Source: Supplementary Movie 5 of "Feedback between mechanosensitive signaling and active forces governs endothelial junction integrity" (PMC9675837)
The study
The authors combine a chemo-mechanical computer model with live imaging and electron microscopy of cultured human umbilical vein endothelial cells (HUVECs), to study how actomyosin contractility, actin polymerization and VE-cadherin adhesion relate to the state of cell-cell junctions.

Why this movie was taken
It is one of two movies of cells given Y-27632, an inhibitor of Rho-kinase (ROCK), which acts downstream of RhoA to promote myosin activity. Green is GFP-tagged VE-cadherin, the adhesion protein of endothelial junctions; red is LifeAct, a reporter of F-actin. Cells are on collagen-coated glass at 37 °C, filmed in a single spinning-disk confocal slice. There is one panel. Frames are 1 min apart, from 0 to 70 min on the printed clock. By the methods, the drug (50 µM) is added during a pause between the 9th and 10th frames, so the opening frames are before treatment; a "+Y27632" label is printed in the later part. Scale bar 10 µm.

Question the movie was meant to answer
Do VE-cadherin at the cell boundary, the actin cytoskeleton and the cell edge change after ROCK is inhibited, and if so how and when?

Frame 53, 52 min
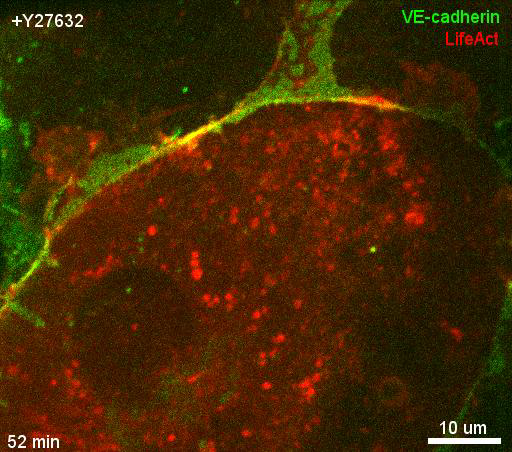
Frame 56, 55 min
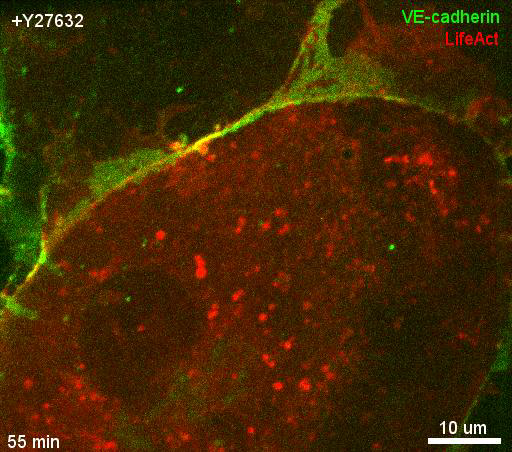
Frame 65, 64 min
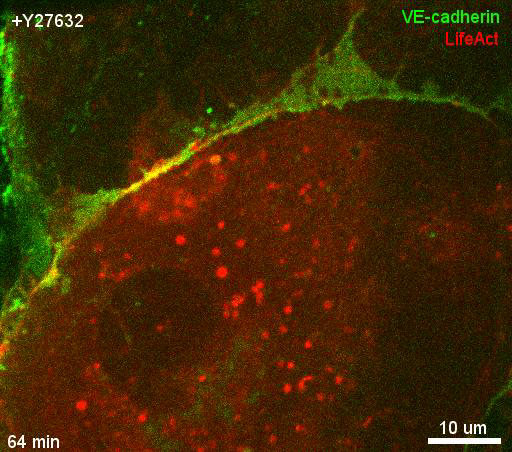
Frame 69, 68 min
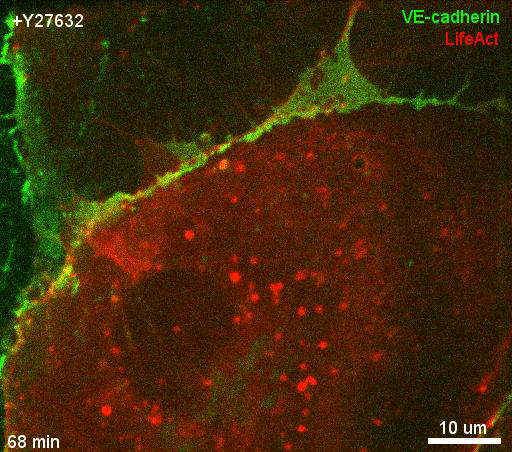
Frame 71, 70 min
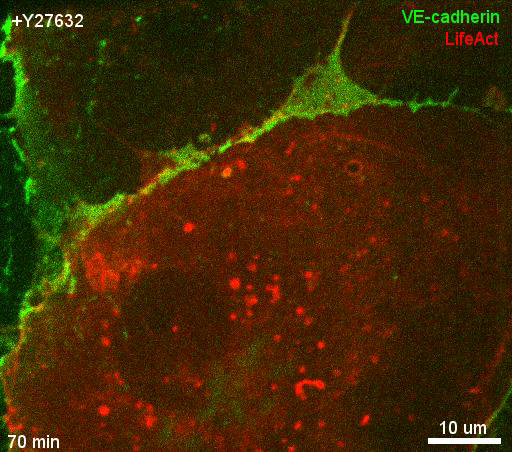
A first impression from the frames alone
Several signs of partial reversal appear late, with the drug presumably still present. From about 60 min, three structures change together. VE-cadherin beyond the corner retreats to a thin line that bears spikes again by 64-70 min. The wide neighbour-neighbour overlap collapses toward a line. A thin edge-parallel actin arc forms from about 66 min. The notes treat these separately as turnover. Together they could mean that some pull returns, for example through MLCK, MRCK or drug decay, or that spikes can form without ROCK. Thick stress fibres stay absent, so any recovery is partial.

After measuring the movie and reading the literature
Cell contacts narrow late despite contraction blocker
About 40 to 60 minutes after a drug that weakens cell contraction was added, broad contacts between blood-vessel cells drew in to narrow bands in 2 of 2 films from what the paper lists as one experiment, but an untreated film does the same, so this does not show that contraction recovered.

After the ROCK inhibitor this endothelial cell loses its thick stress fibres, spreads, and its VE-cadherin becomes smooth. The proposal is that the last 10-15 minutes undo part of this. What would decide it was not available: no tension or phospho-myosin signal, no drift correction, no vehicle-treated film of equal length opened.

One change is solid. Beyond the three-cell corner a VE-cadherin plaque grows at frames 55-61 and then thins from 20 to 10 px by frame 71. In that region the area falls by 29% while total signal is unchanged, so the protein is gathered, not lost. The neighbours' overlap also narrows, but it began near frame 47 and rebounded first. A faint actin arc parallel to the edge becomes clear only in the last three or four frames, and an earlier actin wave gives similar contrast values. Spikes are visible by eye, but counting finds no rise. The cell edge moves back in 7 of 9 columns, yet a hole inside the cell moves as far, so I do not claim retraction. Along the whole upper junction the broad VE-cadherin does not drop below its earlier level. The three changes therefore overlap without starting together, and reversal is local.

The second drug film repeats the narrowing at its left junction: broad area falls from 5001 to 1828 px, and gaps open. Its top-right border does not repeat it. That makes 2 of 2 fields, but the paper lists one live experiment with this drug and multiple imaging positions. Of two untreated films, one collapses a broad patch within 20 minutes and later retracts; the other does not.

The plainest reading is the gathering half of a known cycle, in which a lamellipodium lays down an overlapping VE-cadherin plaque that is then drawn into a line. It needs some pull but not recovered ROCK tension, and thick fibres do not return in this cell. Delayed ROCK-independent contraction would better explain similar timing in two fields; light or handling stress is also open. These cannot be separated here.

The source paper reports loss of bundles and more protrusion. Its F-actin trace stays near zero, against recovery; its protrusion trace declines late, and its last example images match about the middle of this film. What is left as new is the late timing under drug. Vehicle and refreshed-drug dishes filmed for three hours, with phospho-myosin staining, would test it.

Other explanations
(a) Delayed cell-wide return of pull without ROCK (MLCK, MRCK) or loss of drug activity. FOR: late narrowing in 2 of 2 fields; in Movie 4 left, broad area falls from 5001 px (f51-55) to 1828 (f66-70), mean VE-cadherin rises from 56 (f36) to 118 (f61), and gaps open. AGAINST: that mean then falls to 93 and total from 676k (f51) to 510k (f71); linear-feature index in the main movie stays low (52 at f10, 4.6 at f64, 9.3 at f70) and in Movie 4 rises only from 14.9 (f58) to 20-23, no higher than at f31-40 (noisy); broad VE-cadherin along the whole main junction does not fall below its f51-55 value; drug decay within an hour is unlikely (general knowledge). About 0.25. (b) Imaging time, light or shared handling. FOR: untreated Movie 1 also ends in retracted edges and gaps; both drug fields may share a dish (multiple positions, one experiment). AGAINST: Movie 2, untreated, keeps its broad area (1051 to 1112 px). About 0.2. (c) Drift or focus. FOR: the hole in the cell moves with the edge; arc is seen in few frames. AGAINST: plaque thickness and total signal do not depend on position in this way. Could explain edge retreat and part of the arc, not the compaction. About 0.1 overall.

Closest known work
Nearest opened: PMC7815704 (passages). Same: HUVEC plaque at an overlap, then retraction and clustering. Different, and left as new: it happens late under ROCK inhibition, in 2 of 2 fields of one experiment, with a faint arc in 1. Source PMC9675837 (opened): untreated gap-heal cycles and loss of bundles under Y-27632. Titles and abstract openings only, not opened: PMC4320108 (local lamellipodia), PMC6119192 (oscillating junction lamellipodia in vivo), PMC3767655 (adhesion loss under Y-27632), PMC3940853 (MRCK and myosin light chain), PMC13137838 (reversible VE-cadherin linearization with actomyosin relaxation in HUVECs; could be closer, should be read).

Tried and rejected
Edge reversal as a firm result: withdrawn, because drift was not tested and an internal hole moves with it. Return of spikes as a count: not supported by the piece counter, which finds 9-10 before drug; the same counter also falls as untreated Movie 1 collapses (8.8 to 4.6), so its spiky line is by eye. Skeleton ends and perimeter measures: dominated by plaque texture and fragments. Column-aligned arc profile: contaminated by granules. Linear-feature index: picks up dark-area noise. Two CK-666 movies were viewed but are not a matched test. Display step, saturation and bleaching: not the cause at f55-71.

